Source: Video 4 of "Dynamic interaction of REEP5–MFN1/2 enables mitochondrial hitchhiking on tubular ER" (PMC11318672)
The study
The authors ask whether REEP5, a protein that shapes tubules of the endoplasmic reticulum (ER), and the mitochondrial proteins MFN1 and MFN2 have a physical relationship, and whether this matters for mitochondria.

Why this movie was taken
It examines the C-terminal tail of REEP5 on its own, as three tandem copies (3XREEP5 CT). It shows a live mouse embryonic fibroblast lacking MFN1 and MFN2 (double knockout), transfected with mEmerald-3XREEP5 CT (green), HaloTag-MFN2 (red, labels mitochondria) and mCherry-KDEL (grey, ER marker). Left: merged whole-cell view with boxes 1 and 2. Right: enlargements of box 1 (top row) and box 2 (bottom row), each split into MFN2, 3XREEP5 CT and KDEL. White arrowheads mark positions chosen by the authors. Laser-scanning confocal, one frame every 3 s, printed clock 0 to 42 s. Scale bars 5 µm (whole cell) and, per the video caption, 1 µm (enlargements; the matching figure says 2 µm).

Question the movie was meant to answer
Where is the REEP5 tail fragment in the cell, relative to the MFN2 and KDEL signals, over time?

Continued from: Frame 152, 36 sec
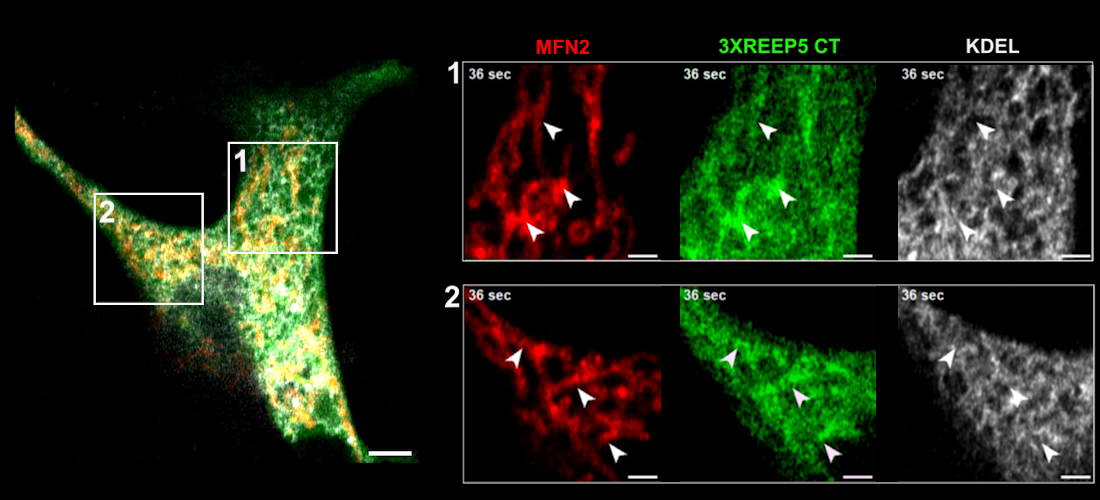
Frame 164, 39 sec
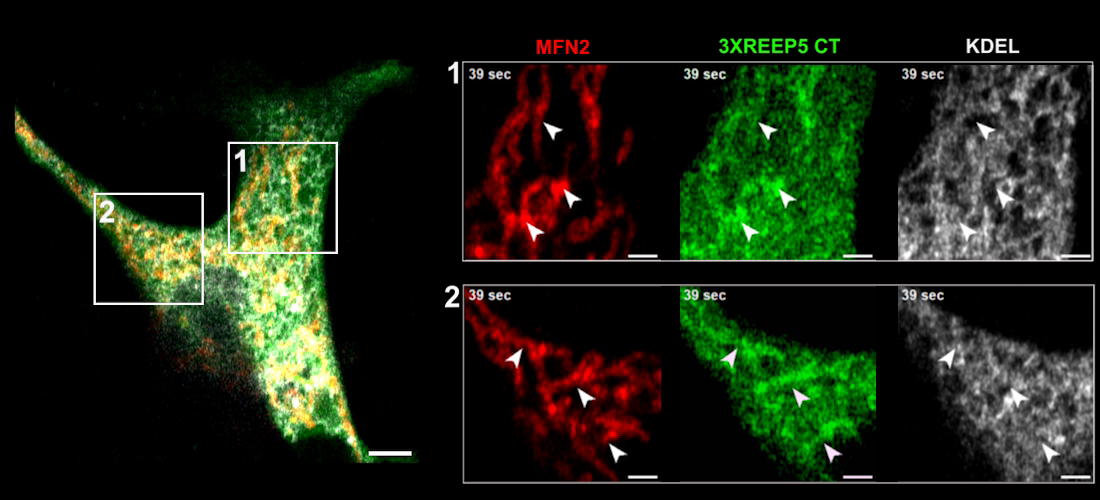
Tail and mitochondrion weaken together in one place, which is what a mitochondrial location predicts. In box 1, the lower part of the cell-edge tubule fades in MFN2, and the tail strand there sinks most of the way into the cytoplasmic pool. The mitochondrion has probably slid or tilted out of focus; no division is resolved. The MFN2 loop persists, and the tail still covers most of its arch and both lower arrowheads, at slightly lower contrast. KDEL remains bright at the lowest arrowhead, so that spot is still ambiguous.

The small MFN2 ring is dimmer and a curved strand appears to join its side, probably by bending or overlap. Its tail patch is the weakest so far.

In box 2, the tail forms a clean oblique strand along the MFN2-labelled tubule by the middle arrowhead, as bright against its surroundings as at 36 s. KDEL is bright near this arrowhead but shows no matching strand. The bridge toward the upper arrowhead persists in both signals.

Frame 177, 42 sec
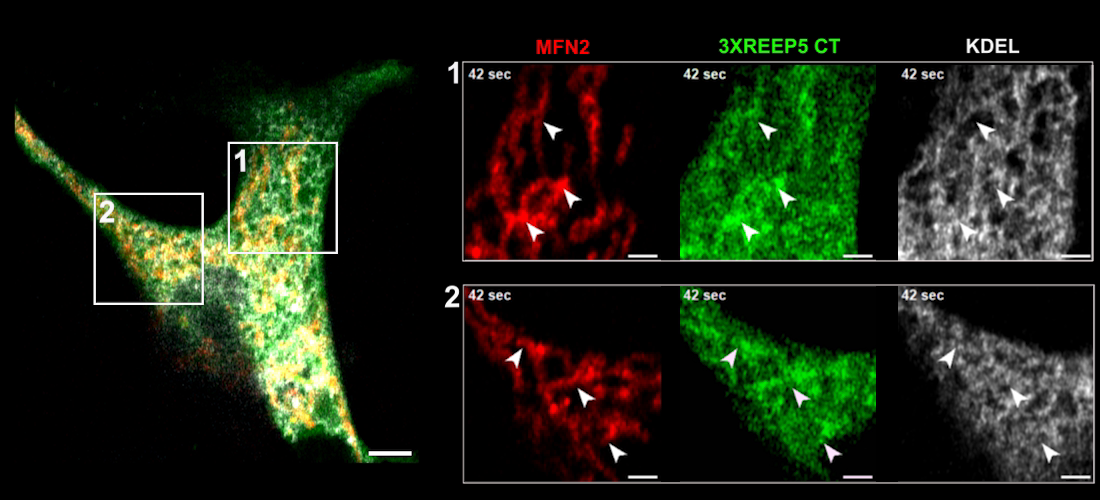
The tail ends the movie still enriched at mitochondria above a large free pool. In box 2 the tail and MFN2 dim together and KDEL slightly, so the broader look of the strand by the middle arrowhead is probably focus or noise; the tail still lies along the MFN2-labelled tubule there and along the bridge that formed toward the upper arrowhead.

In box 1, the MFN2 loop persists and the tail stays concentrated by both lower arrowheads. The lower part of the cell-edge tubule remains weak in both signals. The large ER gap beside the lowest arrowhead has shrunk to well under half its early area without a matching change in the tail.

Over 42 s, the tail without its ER anchor matches mitochondria far better than ER, about equally in the two boxes. Its pattern also drifts at the same pace as the MFN2 pattern and more slowly than the ER mesh, as expected if it rides on mitochondria. Because every mitochondrion followed here carries MFN2, the movie cannot show that MFN2 is what holds the tail; that needs a cell without it.

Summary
REEP5 normally sits in the ER membrane with its C-terminal tail in the cytosol (PMC7031342), where it could meet the cytosolic parts of MFN2 on the mitochondrial outer membrane. Here the tail, without its ER anchor, forms a large free cytoplasmic pool plus a mitochondria-associated pool. In every frame and in both boxes the tail is about 1.7 to 2 times as bright over MFN2-labelled mitochondria as over MFN2-free cytoplasm, on the display scale. In box 1 it follows a cell-edge tubule and the arch of a curled mitochondrion; in box 2 it follows a strand by the middle arrowhead throughout. The clearest event is in box 2: an MFN2-labelled bridge, absent at 0 to 12 s, appears between the upper and middle arrowheads from 18 to 30 s and lasts to 42 s, and the tail rises along it while KDEL does not. Late in box 1, the lower cell-edge tubule fades in MFN2 and tail together. Free protein should disperse within a second, so the tail is probably held at mitochondria or keeps rebinding. The KDEL mesh changes faster than either, without a matching change in the tail. No fusion or division is resolved.

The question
The tail fragment is spread through the cytoplasm and locally enriched along MFN2-labelled mitochondria. Its local pattern correlates with MFN2 at about 0.65 to 0.77 in single frames, against about 0.2 or less with KDEL, and it drifts at the pace of the mitochondria. The best evidence is the box 1 arch, the box 2 strand and the new box 2 bridge, where the tail is high and KDEL is not. The lowest box 1 arrowhead is a poor test, because KDEL is bright there in most frames. The free pool, noise and crowded organelles limit what one frame shows, a small crossover between channels cannot be excluded, and the authors chose the marked sites. The whole-cell view is a still image, so only the enlargements report change. One cell, at confocal resolution and without an MFN2-free comparison, cannot show direct binding or that MFN2 recruits the tail. In this study's Video 3, full-length REEP5 stays at the marked mitochondrial contact after bleaching in the cell with MFN2 and is lost in the cell without it, which fits but does not test the tail alone.

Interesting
First, tail and mitochondria appear together where the box 2 bridge forms. The tail may ride in on the moving mitochondrion or bind it on arrival, or a focus change may bring both into view. Confidence is moderate; fast volume imaging with photobleaching of the bridge would separate them.

Second, a small MFN2-labelled ring in lower box 1 carries a weaker tail signal, filled in rather than ring-shaped, while KDEL is low there. The ring could be a curled or cup-shaped mitochondrion enclosing cytosol and tail, or its outline could be lost to blur. Confidence is low to moderate; super-resolution stacks would test it.

Third, the tail's apparent sharpening and blurring from frame to frame is mostly noise and, in box 2, shared dimming of all three signals. Rapid exchange with the free pool is still possible but is not reported here; photobleaching recovery on single mitochondria would measure it, with soluble mEmerald as a control. The cell's upper process shows tail with little MFN2, but KDEL is also faint there, so it may simply lie out of focus and cannot show that enrichment needs mitochondria.

